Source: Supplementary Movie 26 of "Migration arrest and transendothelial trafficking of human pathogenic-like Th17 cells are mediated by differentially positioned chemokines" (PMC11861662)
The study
The authors sort human CD4+ T cell subgroups from healthy donors' blood by their chemokine receptors, perfuse them over cytokine-activated endothelial monolayers in flow chambers, and test what individual receptors and ligands do in T cell trafficking.

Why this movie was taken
It is the no-antagonist control for a test of the CCR2 blocker BMS22. The T cells are CCR6+(high)CCR2+. The monolayer is TNF-α-activated human umbilical vein endothelial cells (HUVECs), transduced with lentivirus encoding a chimera of CCL2 (a CCR2 ligand) and the C-terminal glycosaminoglycan-binding sequence of CXCL9, designed to be held on the cell surface. Single panel, greyscale DIC, 20x objective, no fluorescent marker shown. According to the methods, shear stress is 0.75 dyne/cm2 for 4 min, then 3 dyne/cm2 for 16 min; a cell passing under the monolayer is recognised by stepwise darkening. The printed clock runs from 0 to about 20 min; 99 frames, so about 12 s apart if evenly spaced. Scale bar 50 µm. Flow direction is not stated.

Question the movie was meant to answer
How do these T cells behave on endothelium expressing the chimera when CCR2 is not blocked?

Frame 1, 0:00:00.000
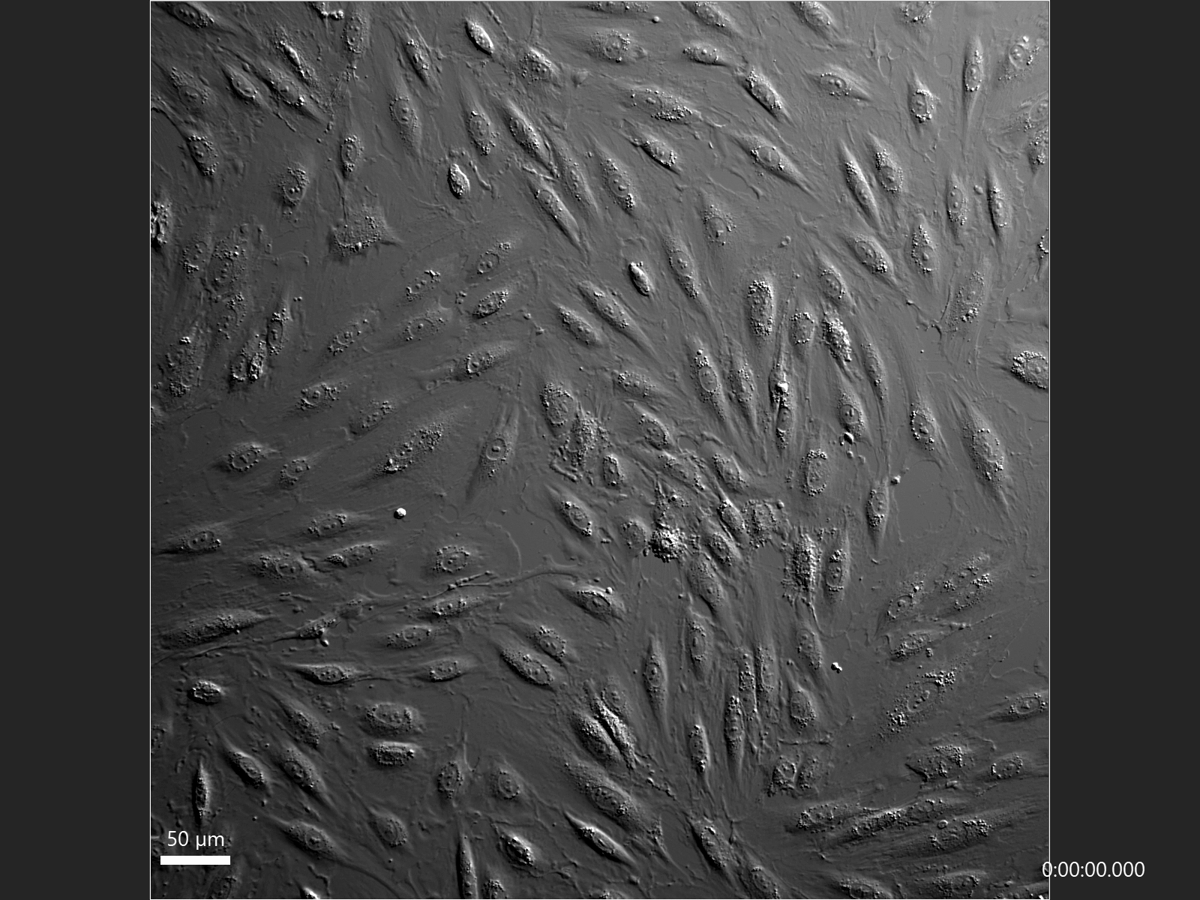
The endothelium forms a nearly continuous sheet of flattened, spindle-shaped HUVECs, their granular cell bodies bulging around the nuclei and their thin margins spreading between them, and it is not yet visibly occupied by T cells. TNF-α is known to make such cells display E-selectin, VCAM-1 and ICAM-1 and produce chemokines, including the CCR6 ligand CCL20. Selectins and VCAM-1 capture T cells from flow, chemokine signals through Gαi-coupled receptors activate integrins so that the cells arrest, and the T cells then flatten, crawl and squeeze through, usually at endothelial junctions.

Soluble CCL2 would be washed away by flow; the CXCL9 tail should tether the chimera to surface glycosaminoglycans, where CCR2 on an arrested T cell could read it. With CCR2 unblocked, the movie asks whether the T cells stay on top or go under, darkening stepwise as they lose DIC relief.

At time zero the population has barely arrived, if at all. One compact, refractile round body, roughly 8–10 µm across, could be a first T cell, but it and a few smaller bright bodies might equally be debris or dying endothelial cells. No cell is spread or dark enough to call transmigrated. A few rough, heavily granular HUVECs look stressed, but most of the sheet looks healthy.

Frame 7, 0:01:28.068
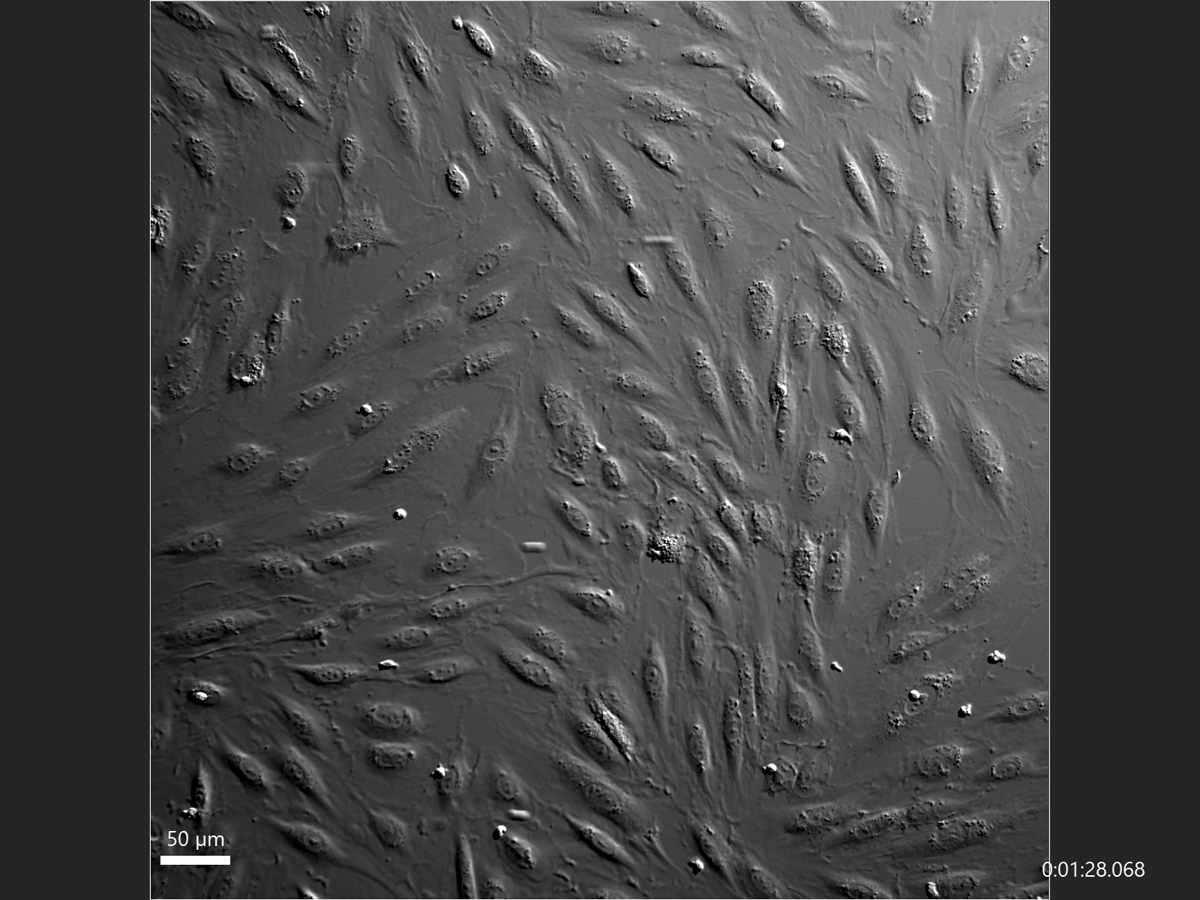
The T cells have now arrived and the endothelium is capturing them from flow, with arrest beginning on top of the sheet. The first clear one settles on a HUVEC by about 44 s and is still there at 1:28. More follow, until a dozen or more small refractile cells are scattered over the monolayer. Others are still passing, smeared into parallel streaks along the flow axis, and a few touch down but are gone from that spot one frame later. Probably selectins and VCAM-1 make these brief tethers, and only some cells receive enough chemokine signal to lock their integrins.

Several arrested cells are already irregular, one star-shaped and one elongated, so polarisation seems to begin within tens of seconds. That fits Gαi signalling but cannot separate CCR6 from CCR2. All remain bright, so none has visibly gone under.

The round body present at time zero has neither moved nor spread, making a newly recruited, responding T cell less likely.

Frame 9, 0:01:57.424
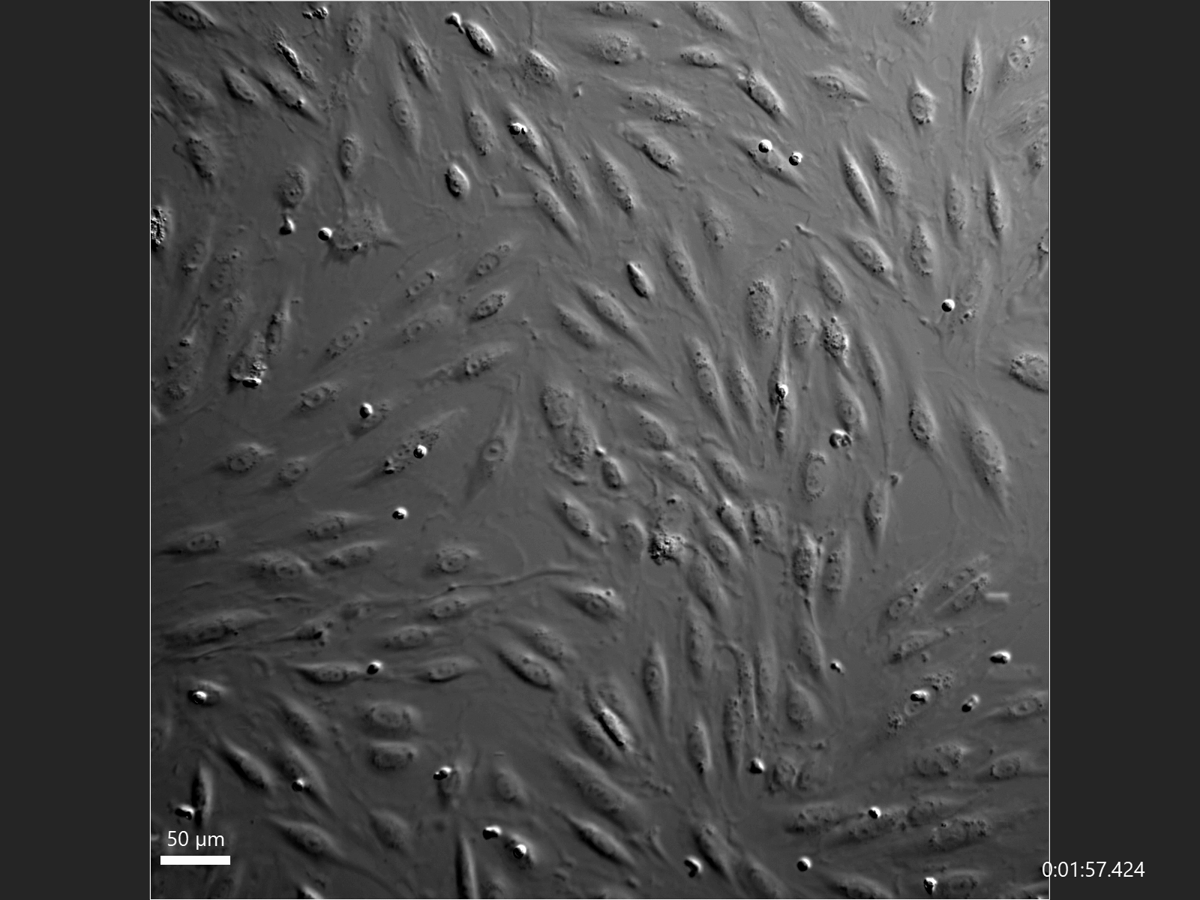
The T cells are still accumulating under the low-shear phase, and some of those already arrested have now begun to shift over the endothelium. Three slide about 9 µm in 29 s, roughly 18 µm/min, within the range known for T cells crawling on activated endothelium. All three go the same way along the axis of the passing streaks, and one of them is still round, so drag from the flow may help to slide cells whose grip is still weak. Others shift about 3–8 µm in different directions, some the opposite way, and several stay put. Those opposed shifts fit active crawling better than drift; probably LFA-1 binding ICAM-1 gives them traction while actin pushes the front forward.

Capture remains selective. New round cells settle on the HUVECs and some hold their spot for at least 15 s, while at least four others touch down and are gone from theirs within a similar time. Newly attached cells are mostly round, as expected before chemokine-driven spreading.

No cell has convincingly darkened, so transmigration is not yet evident. The focus has shifted, softening the HUVEC granules, so the more compact look of some T cells need not mean they have lost polarity.

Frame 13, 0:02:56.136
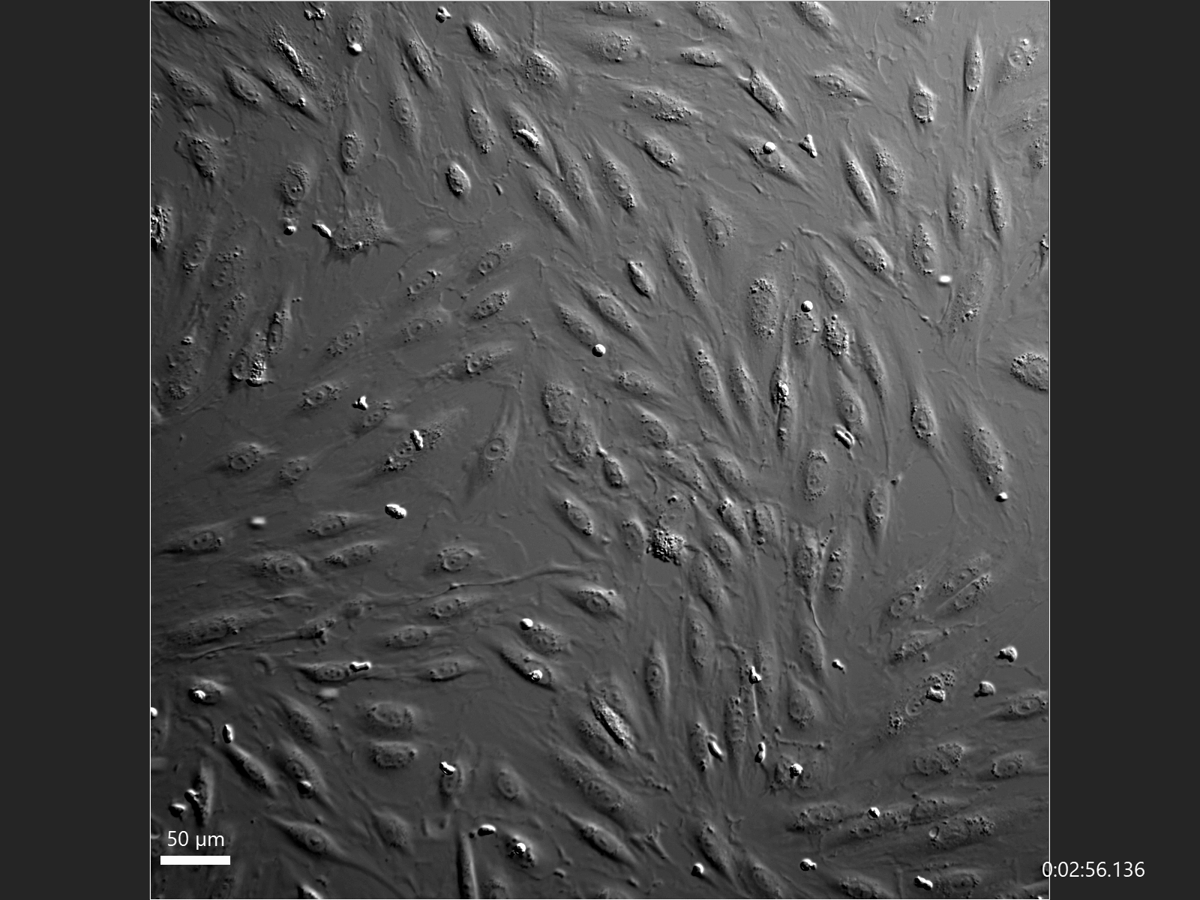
The captured T cells are now switching from arrest to polarisation, while low-shear recruitment continues. One cell, round on a HUVEC at 1:57, pushes out an extension by 2:26 and is a rod about 14 µm long by 2:56. Others become lobed, elongated or Y-shaped. The change continues after focus has sharpened, so it is real. Probably chemokine signalling through Gαi and Rac drives actin at the front while myosin contracts the rear. CCR2 reading the tethered chimera could contribute, but so could CCR6.

Many of these cells reshape almost in place, so polarising does not yet mean travelling far. One newcomer lands at 2:12 directly beside the round body that has been there since time zero and presses against it by 2:56. That body may be debris rather than a T cell, so the pairing could be chance, or a bump that slows passing cells.

New round cells keep arriving, others blur past in the flow, and at least one attached cell is lost. Nearly all remain bright. One grows less conspicuous against a HUVEC body, but with the focus change that is not convincing darkening, so transmigration is still unproven.

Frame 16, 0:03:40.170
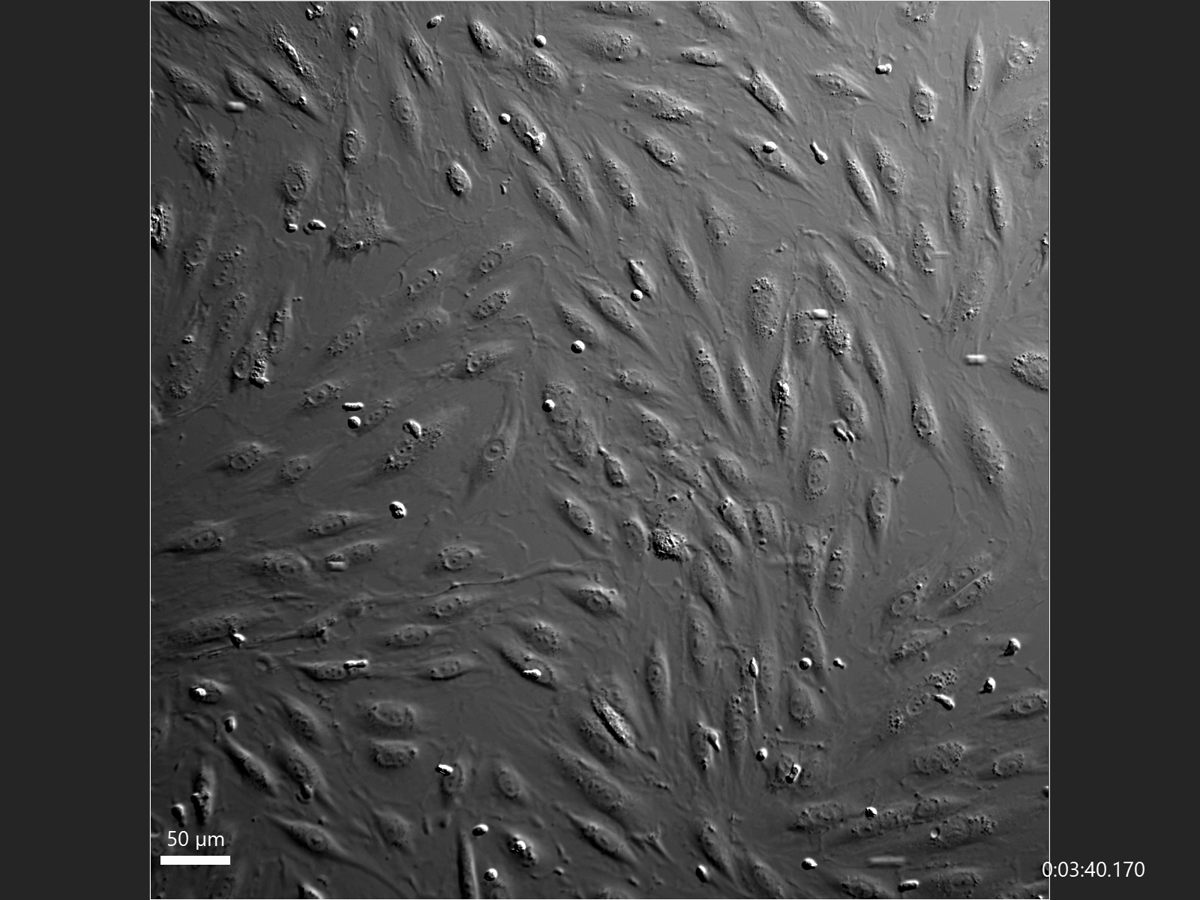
The first T cells may now be starting to go under the endothelium, still within the low-shear phase. Two arrested cells at the ends of HUVEC bodies lose much of their bright relief between 3:10 and 3:40, while neighbouring T cells stay brilliant, so a focus change does not explain it. In one, a thin dull lobe creeps out beside the brighter body by 3:25–3:40, as expected if the front slides beneath a HUVEC before the rear. The other drops to about half its earlier brightness by 3:25 and grows a thin rim; that fits early entry but equally fits flattening on top, and half a minute of dimness is too short to decide. Both sites fit passage near a cell border, but the junctions are not marked. CCR2 reading the tethered chimera may contribute, with CCR6 as the alternative.

Most T cells remain above, reshaping or crawling; one Y-shaped cell becomes a rod and moves about 8 µm. Recruitment continues: a round cell caught by 3:10 is irregular by 3:40. Adhesion is still reversible, as at least three cells that were attached or touching down at 2:56 have gone.

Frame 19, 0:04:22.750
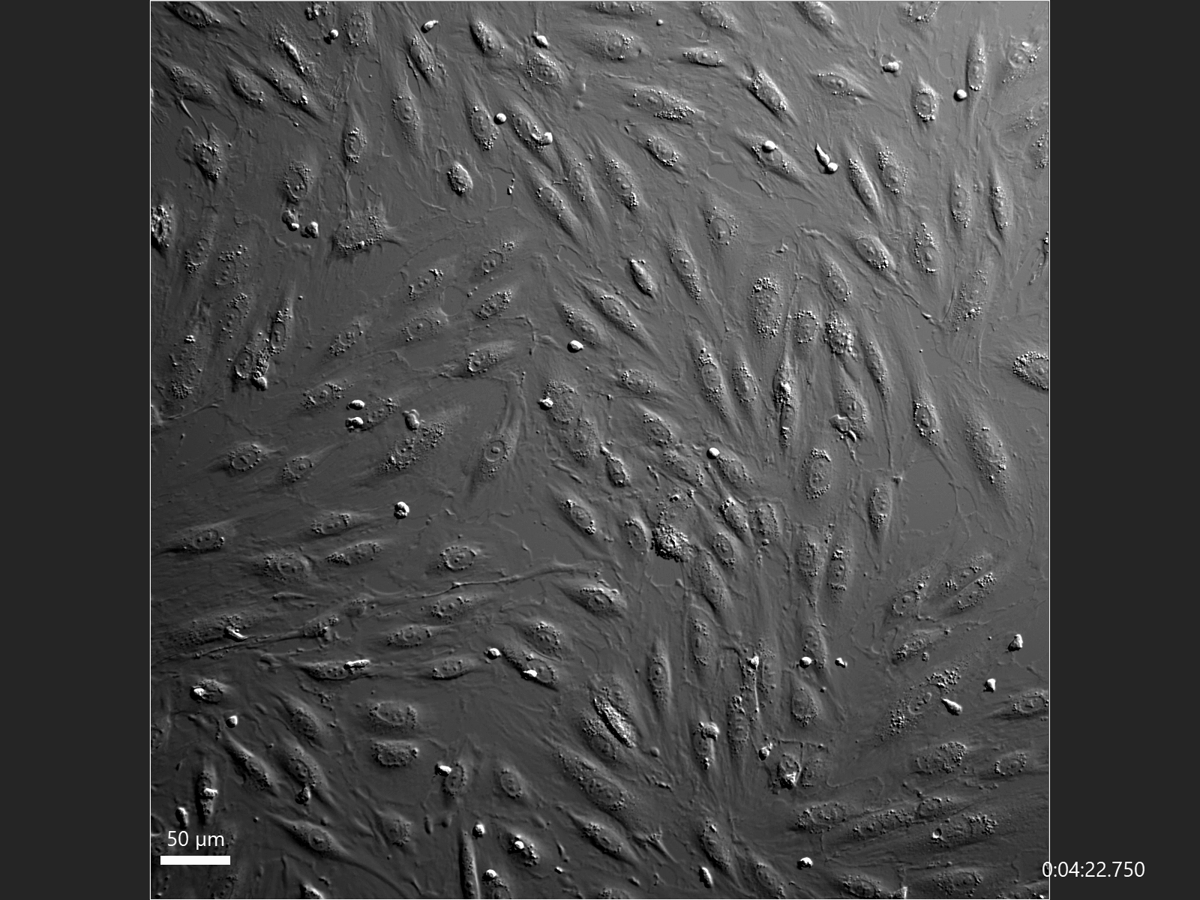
Most arrested T cells hold their grip across the nominal step from 0.75 to 3 dyne/cm², as expected once integrins have taken over from brief selectin tethers. The clock passes 4:00 with no wave of detachment, and polarised cells stay bound, although the exact moment of the flow change is not visible. Probably actin-anchored LFA-1 and VLA-4 carry the load.

Weak contacts still fail: at least two round cells present at 3:40 are gone by 4:09, and several new touchdowns vanish within about 15 s. Others last, including one at a HUVEC tip and one beside a HUVEC body, both held from 3:54 to 4:22. Another lands near a rod-shaped T cell and joins it by 4:09; attached cells may help to catch newcomers, though one pairing could be chance.

The two dimmed cells now part ways. One spreads its thin, dull lobe further beside the HUVEC, which fits a front working beneath the endothelium. The other regains a bright streak by 4:09–4:22, so its dimming was probably flattening or a failed attempt rather than entry. Nothing here separates CCR2 from CCR6.

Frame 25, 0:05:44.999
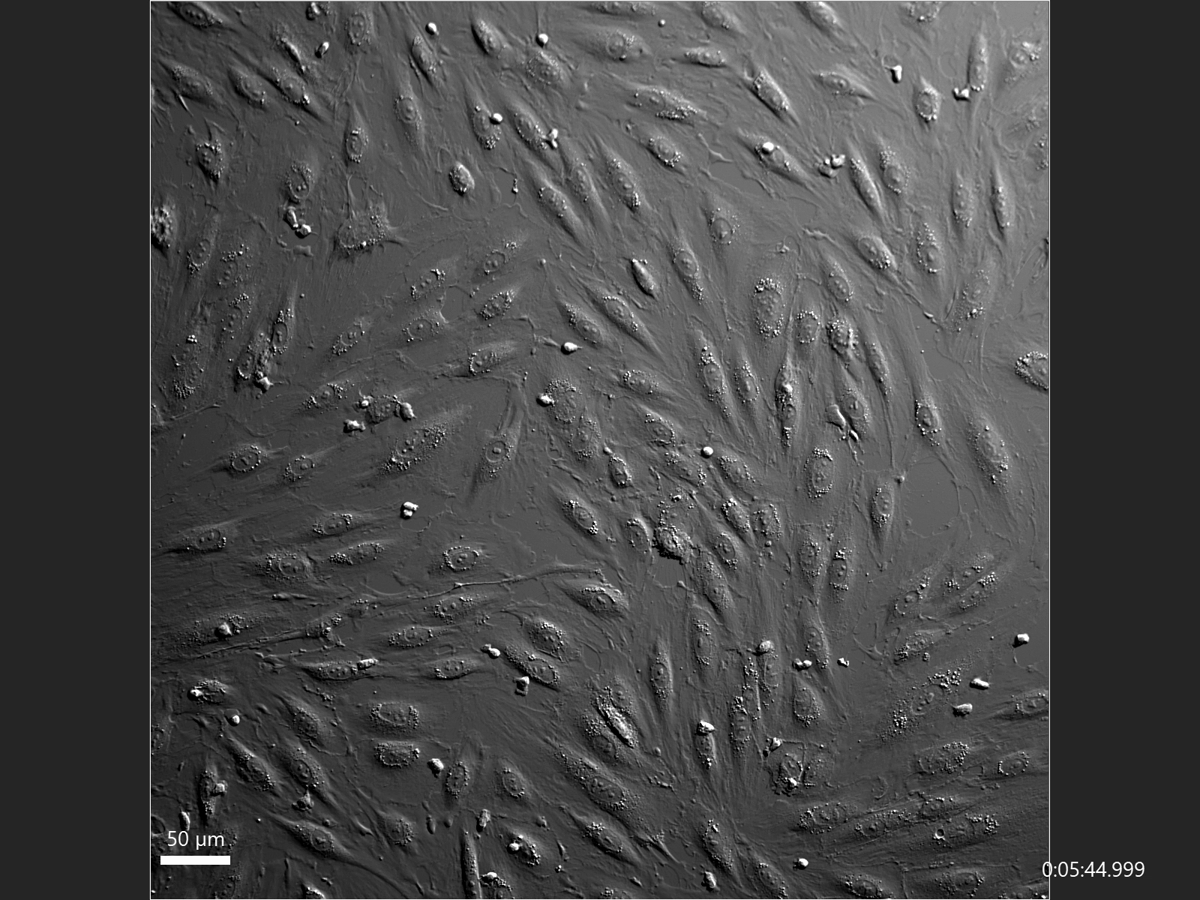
The T cells now withstand the nominal high-shear flow and spend their time reshaping and crawling, while recruitment of new cells appears to have slowed. Nearly all the clearly arrested cells are still attached, and I can identify few convincing newcomers. Faster flow should shorten the contact time for new tethers while sparing integrin-anchored cells, although a falling cell supply would look similar.

Crawling is slow and exploratory. One T cell leaves a HUVEC body for the thin margin beside it, moving about 10 µm in 82 s. Two others, on neighbouring endothelium, move roughly 6–9 µm in opposed directions, so flow is not simply pushing them. Others become lobed almost in place, probably testing for a route through.

The dull T cell at one HUVEC end now spreads as a thin lobe with little relief, drawing away from a small curved body that was already there at time zero; this strengthens the case that it lies at least partly beneath the endothelium. The cell that dimmed only briefly has shifted several micrometres and still shows bright patches, so it is probably crawling on top. Most T cells remain bright and on top.

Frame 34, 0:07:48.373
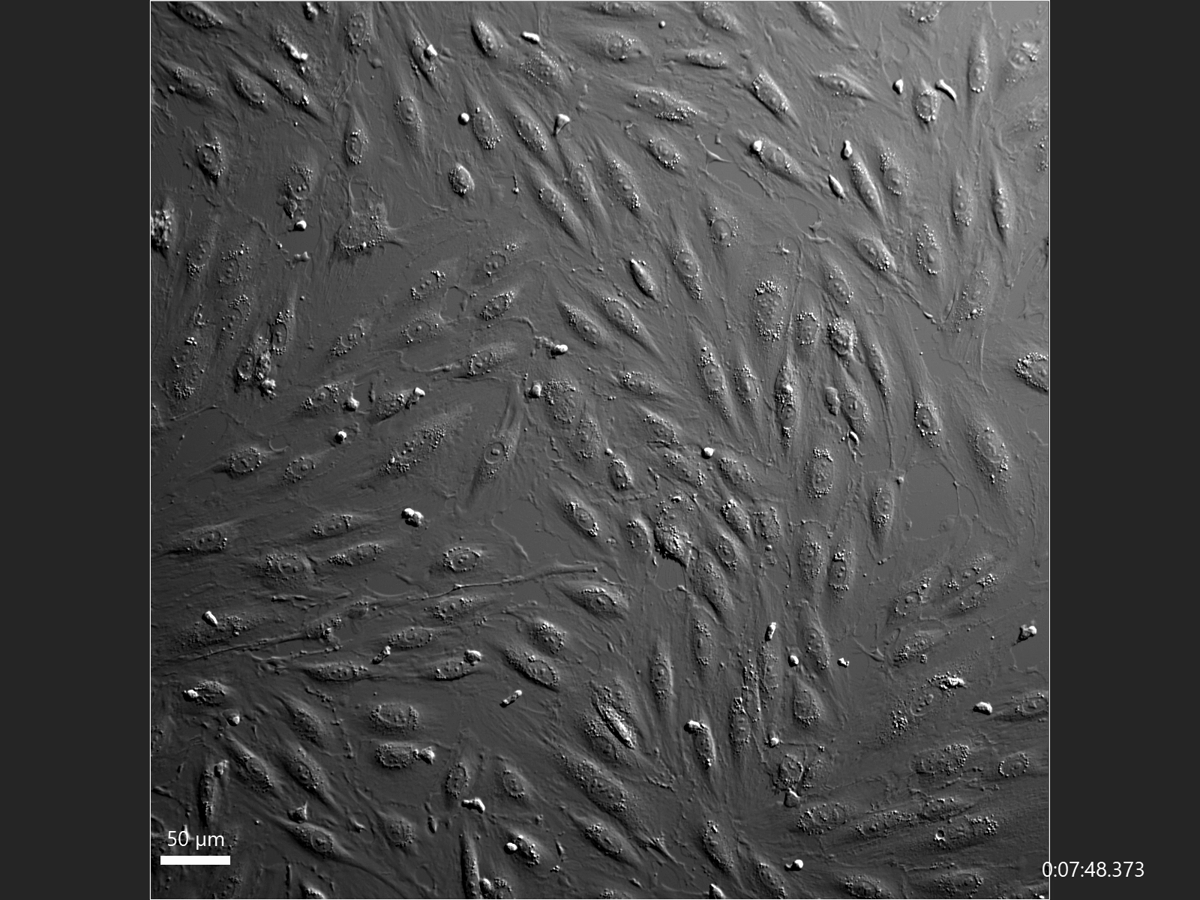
The arrested T cells have moved from reshaping in place to sustained crawling under the nominal high shear. Several travel about 10–15 µm in two minutes, roughly 5–7 µm/min: near one HUVEC tip, one T cell creeps steadily toward a neighbouring HUVEC while another, beside it, goes the opposite way. Probably LFA-1–ICAM-1 bonds renew at the front as the rear releases. Two T cells pressed together separate, one becoming a tapered spindle, so these contacts are not permanent.

New capture remains rare: two cells seem to touch down and are gone within about half a minute, while most established cells stay.

Entry advances unevenly. The T cell with the thin lobe has become a smooth oval of low relief, clear of the small curved body, and probably lies flattened beneath the endothelium. A second T cell, at the end of a heavily granular HUVEC, loses its bright relief from about 6:26, keeps a narrow bright rim at 7:07 and slides out as a dull oval by 7:48, another probable entry. Another T cell shrinks from a lobed body to a small, narrow dumbbell; partial entry would do this, but so would thinning or loss of material. Most T cells remain bright on top.

